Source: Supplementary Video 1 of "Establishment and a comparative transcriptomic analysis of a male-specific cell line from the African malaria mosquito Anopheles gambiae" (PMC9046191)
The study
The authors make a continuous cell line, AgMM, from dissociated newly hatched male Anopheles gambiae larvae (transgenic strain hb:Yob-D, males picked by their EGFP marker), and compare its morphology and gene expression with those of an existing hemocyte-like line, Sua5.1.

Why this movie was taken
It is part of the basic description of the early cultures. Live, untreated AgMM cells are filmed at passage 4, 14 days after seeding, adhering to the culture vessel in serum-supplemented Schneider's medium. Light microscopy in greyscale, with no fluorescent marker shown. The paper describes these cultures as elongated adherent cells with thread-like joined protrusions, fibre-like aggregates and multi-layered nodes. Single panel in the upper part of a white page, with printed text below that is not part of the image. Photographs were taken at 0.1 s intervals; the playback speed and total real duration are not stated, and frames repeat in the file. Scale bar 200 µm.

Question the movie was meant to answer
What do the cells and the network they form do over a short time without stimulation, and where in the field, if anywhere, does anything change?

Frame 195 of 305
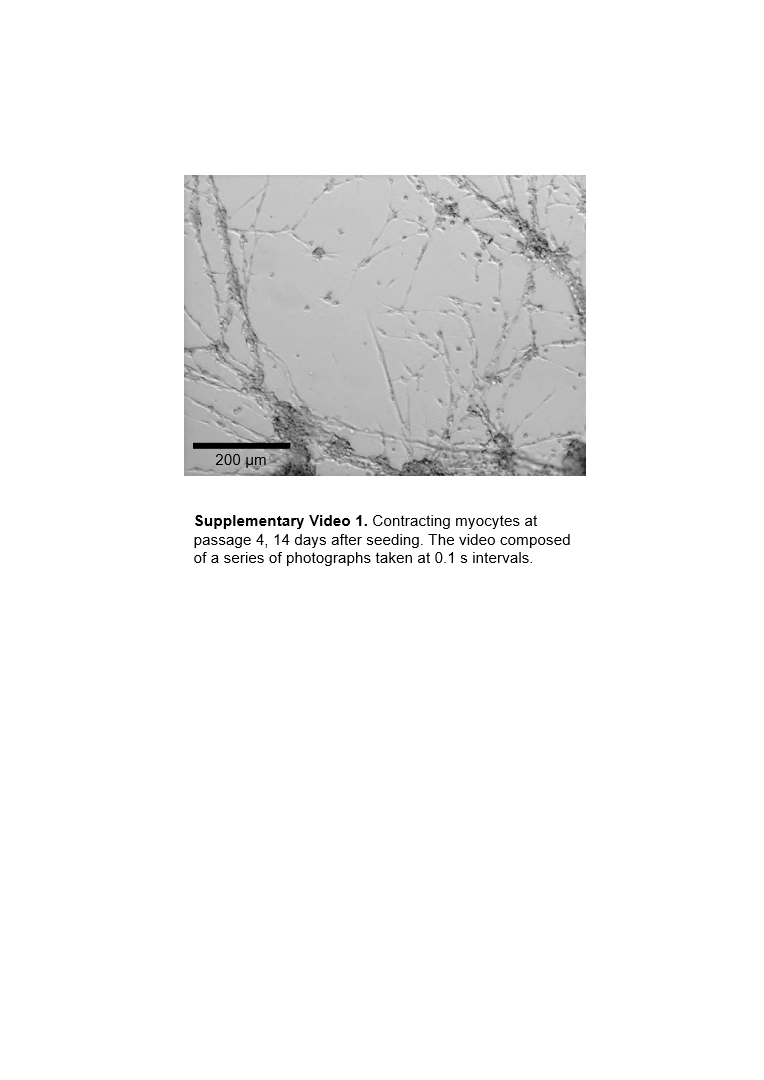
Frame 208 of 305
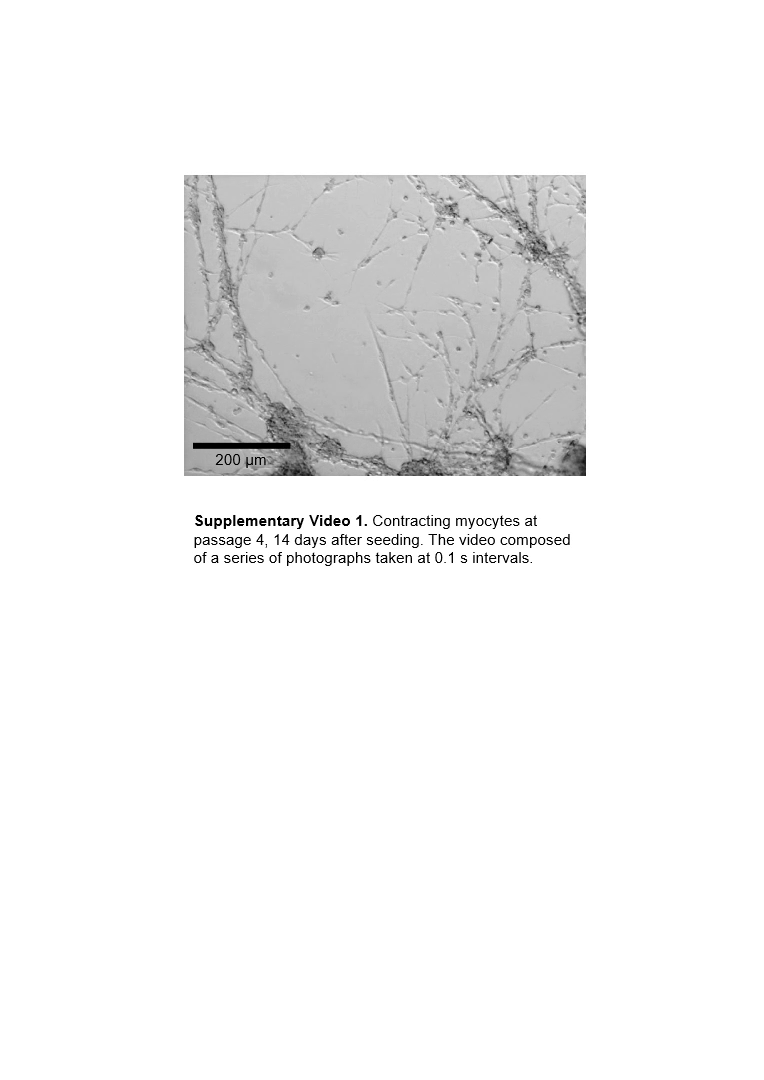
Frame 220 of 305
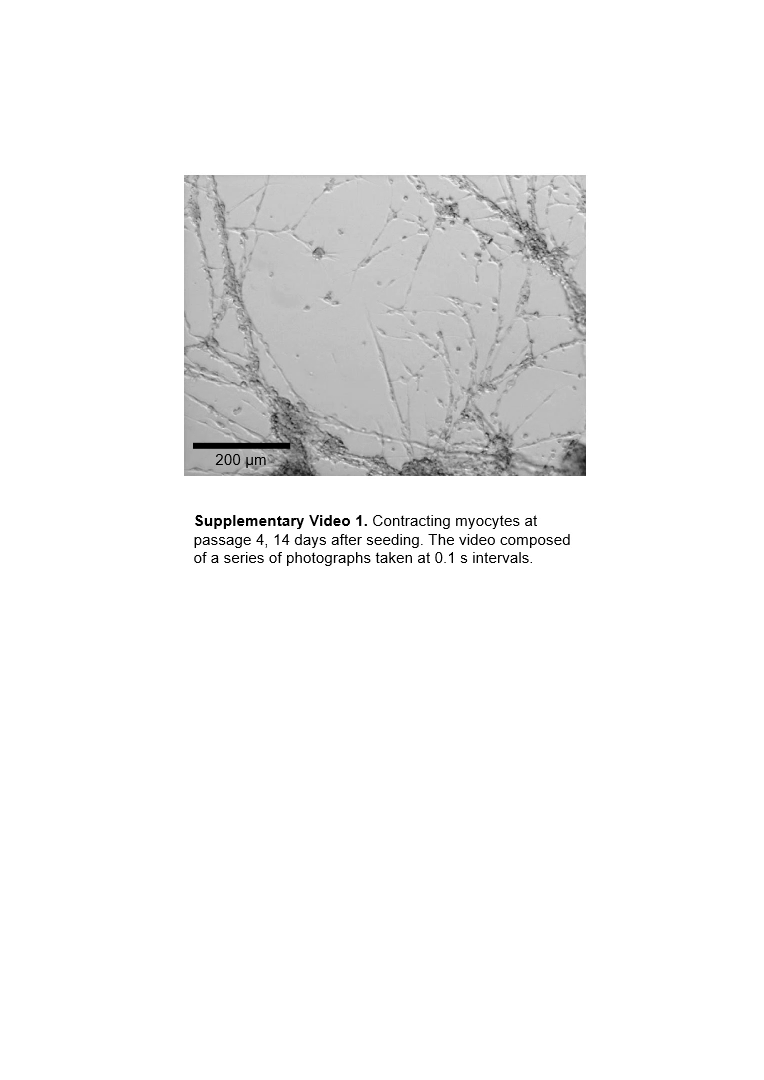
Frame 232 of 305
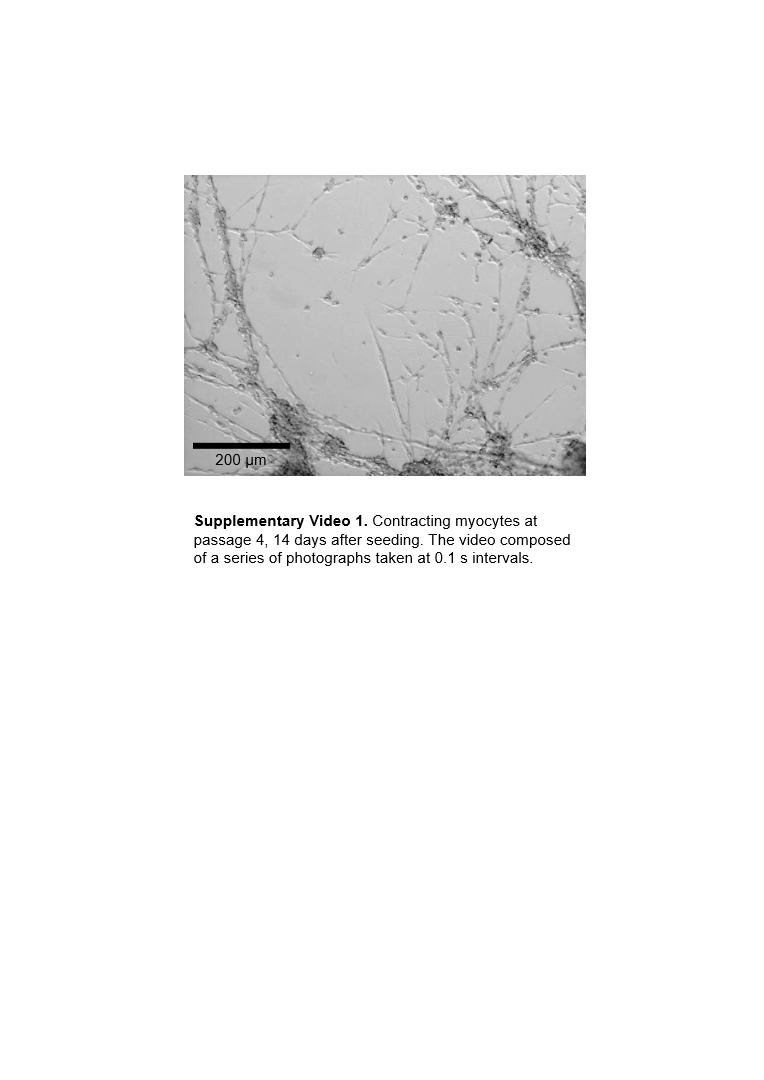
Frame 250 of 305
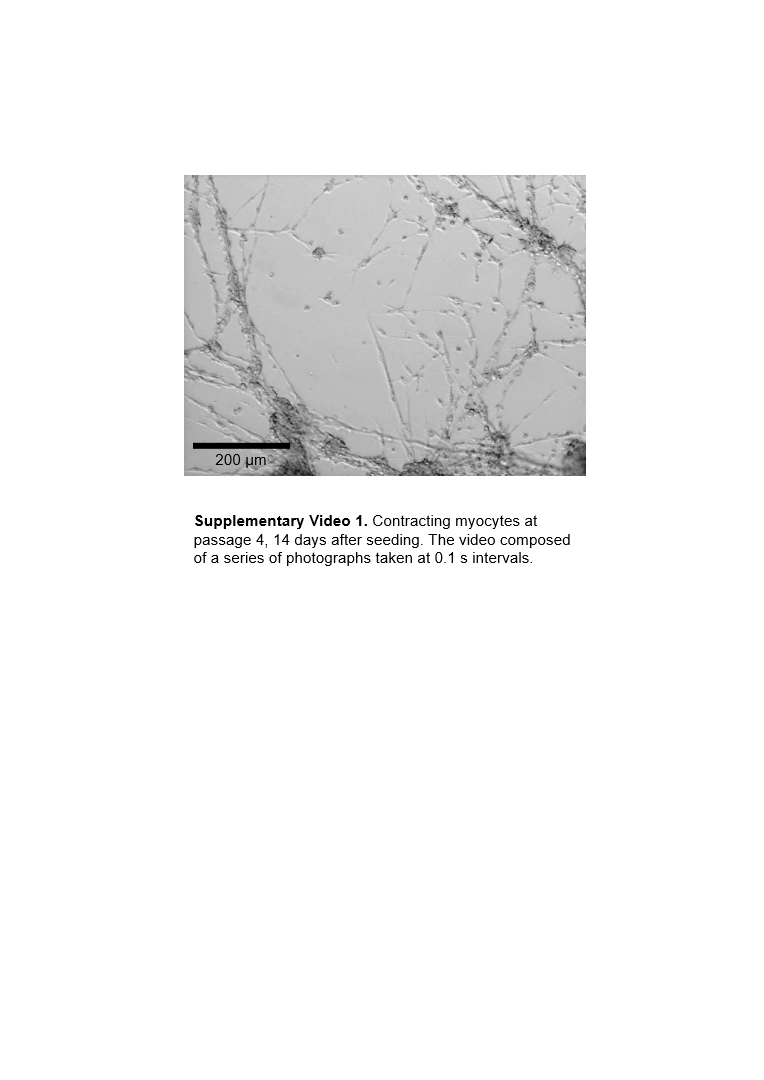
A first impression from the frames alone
Right-hand beats crowd together toward the end, as a burst or acceleration. Seen in frames: from the notes, right-hand upward pulls start near frames 20-26, 80, 123, 189 (junction only), 238, 268, 286 and 298. The later gaps are about 49, 30, 18 and 12 file frames, or roughly 8, 5, 3 and 2 photographs at about six file frames each. Earlier gaps were about 43-66 frames with no trend. The last rise had not recovered when the record ends. Inference: the right-hand pacemaking group may be entering a burst, with beats starting to sum before full relaxation. Established knowledge: in muscle generally, closely spaced twitches sum when calcium is not fully cleared. Caution: this rests on only four intervals, even photograph spacing is assumed, and illumination or warming during filming could raise excitability.

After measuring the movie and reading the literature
Late mosquito-muscle pulls crowd, once, without strand shortening
In one five-second film of twitching mosquito muscle cells, pulls on the right side crowd together in the last second, and the last three move a cell clump and the strand below it together instead of starting with the strand shortening as the earlier ones did, but a single run this short could be chance.

The cells in this film are mosquito muscle cells twitching without stimulation. It contains 50 separate photographs, about five seconds at the stated interval, and its last frame repeats the first photograph. The background does not drift.

The main limit comes first. The late run happens once, in the only movie. If a cluster could fall anywhere, chance gives one this tight 14% of the time. No calcium, voltage or longer film exists to test a cause.

The reader's observation holds. Large pulls on the junction fall at photographs 4, 13, 20, 31, 40, 44, 47 and 49, with gaps 9, 7, 11, 9, 4, 3 and 2. The upper node beats at 5, 14, 21, 40, 44, 47 and 49. The pulls at frames 286 and 298 are separate. The shortening trend has p near 0.03. It weakens to 0.053 when two smaller junction pulls are counted, and to 0.43 when only the largest node beats are kept.

Uneven photography is unlikely, because movement per photograph does not rise in the left field. Left-hand beats mostly show no trend: one of 34 overlapping tests reaches p = 0.042, and it is lost at other thresholds.

The interpretation needs narrowing, because the list mixes pulls from different places. Five times (photographs 9, 23, 28, 31 and 34) the strand shortens with no node beat. In all four earlier node beats the junction had already been pulled well up one photograph before the node peaked. In none of the three later beats was this so; there, node and junction rise together by nearly equal amounts. Distance between node and strand also varies less late, in 12 of 12 ways of measuring it. However, small late shortenings remain in 7 of 12 at the lower threshold, and the strand's quiet ending is not beyond chance (p = 0.057 to 0.19). So I see a change in how the last three pulls are made. I do not show that the strand stopped, or that control was handed over.

The node rests higher between late beats, but its rest positions are flat, not still falling. That argues against simple summing of unfinished twitches, without excluding slow calcium build-up.

The paper reports persistent spontaneous contraction but no timing or site in the text read, its three figures or the supplementary PDF. Irregular beating in networked Manduca muscle cultures is the nearest known result. What is left is a description of one Anopheles field. A longer, time-stamped calcium film of strand and node would test it.

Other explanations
1. Ordinary irregular beating, no systematic change (about 50%; can coexist with two sites). For: scanned cluster p = 0.14; strand gap p = 0.81 or more anywhere; node trend lost at 6 px. Against: unscanned trend p about 0.03 and raised node low points.

2. One group accelerating with summing twitches, the reader's idea (about 20%). For: node gaps 4, 3, 2, higher low points. Against: preceding gaps 9, 7, 19; most recoil takes one photograph and the low points are then flat (3, 3, 3; 6, 6), not still falling. This argues against simple summing but does not exclude slow calcium build-up, which is unmeasured.

3. Uneven photograph spacing or order (under 5%). Against: left-field mean step per block 4.8, 6.0, 5.0, 5.2, 4.8 while the right rises to 9.3; 0 left-side neighbour swaps shorten the path. Bottom region flags two marginal swaps (p34-35, p36-37, gain 0.07 or less) and right two (p20-21, p22-23), none inside the late run.

4. Whole-field warming or lamp effect (about 5%). Against: left beats mostly show no trend. Exceptions: of 34 left-side trend tests one has p below 0.05 (lower-left node, rightward, 5 px: gaps 18, 6, 5, 4, p = 0.042) and another is p = 0.06 (lower-left junction, upward, 2 px); neither holds at the other thresholds, and the tests overlap. A local effect is untested.

5. 286 and 298 as one sustained contraction (under 5%). Against: 9 px fall between, order supported by the left field.

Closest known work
Nearest: PMC3280324 (opened by keyword). Manduca sexta embryonic myotubes form interconnected networks and contract spontaneously 'with irregularity', each contraction lasting hundreds of ms. Same: irregular spontaneous insect muscle beating in a network. Differs: species; pixel-change index, no tracking of two pulling sites in the passages read. Left as new: only the timing and site description for this one Anopheles field.

PMC5095645 (opened by keyword): cultured rat myotubes fire spontaneous bursts, often concomitant across electrodes. Same: bursts in contracting myotubes. Differs: rat, electrical recording, coupled firing.

PMC3394766 (abstract only): insect dorsal vessel tissue contracts autonomously. Differs: excised whole tissue.

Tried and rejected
My first draft said the strand 'stops' and the left network shows 'no trend'. Both were too strong: chance tests do not establish a strand stop, small late shortenings survive with some endpoints, and 1 of 34 left-side tests reaches p = 0.042.

Dense optical flow under-read displacements of 10 px or more and was replaced by multi-reference template matching. Single-template strand tracking failed at p40 and hit its search limit at p47 and p49; the wider search fixed this. The upper-left fibre track failed at p48-49 and was not used. The bead row disagreed between templates by up to 7.5 px and served only as a secondary check. Brightness and sharpness show no trend matching the run.

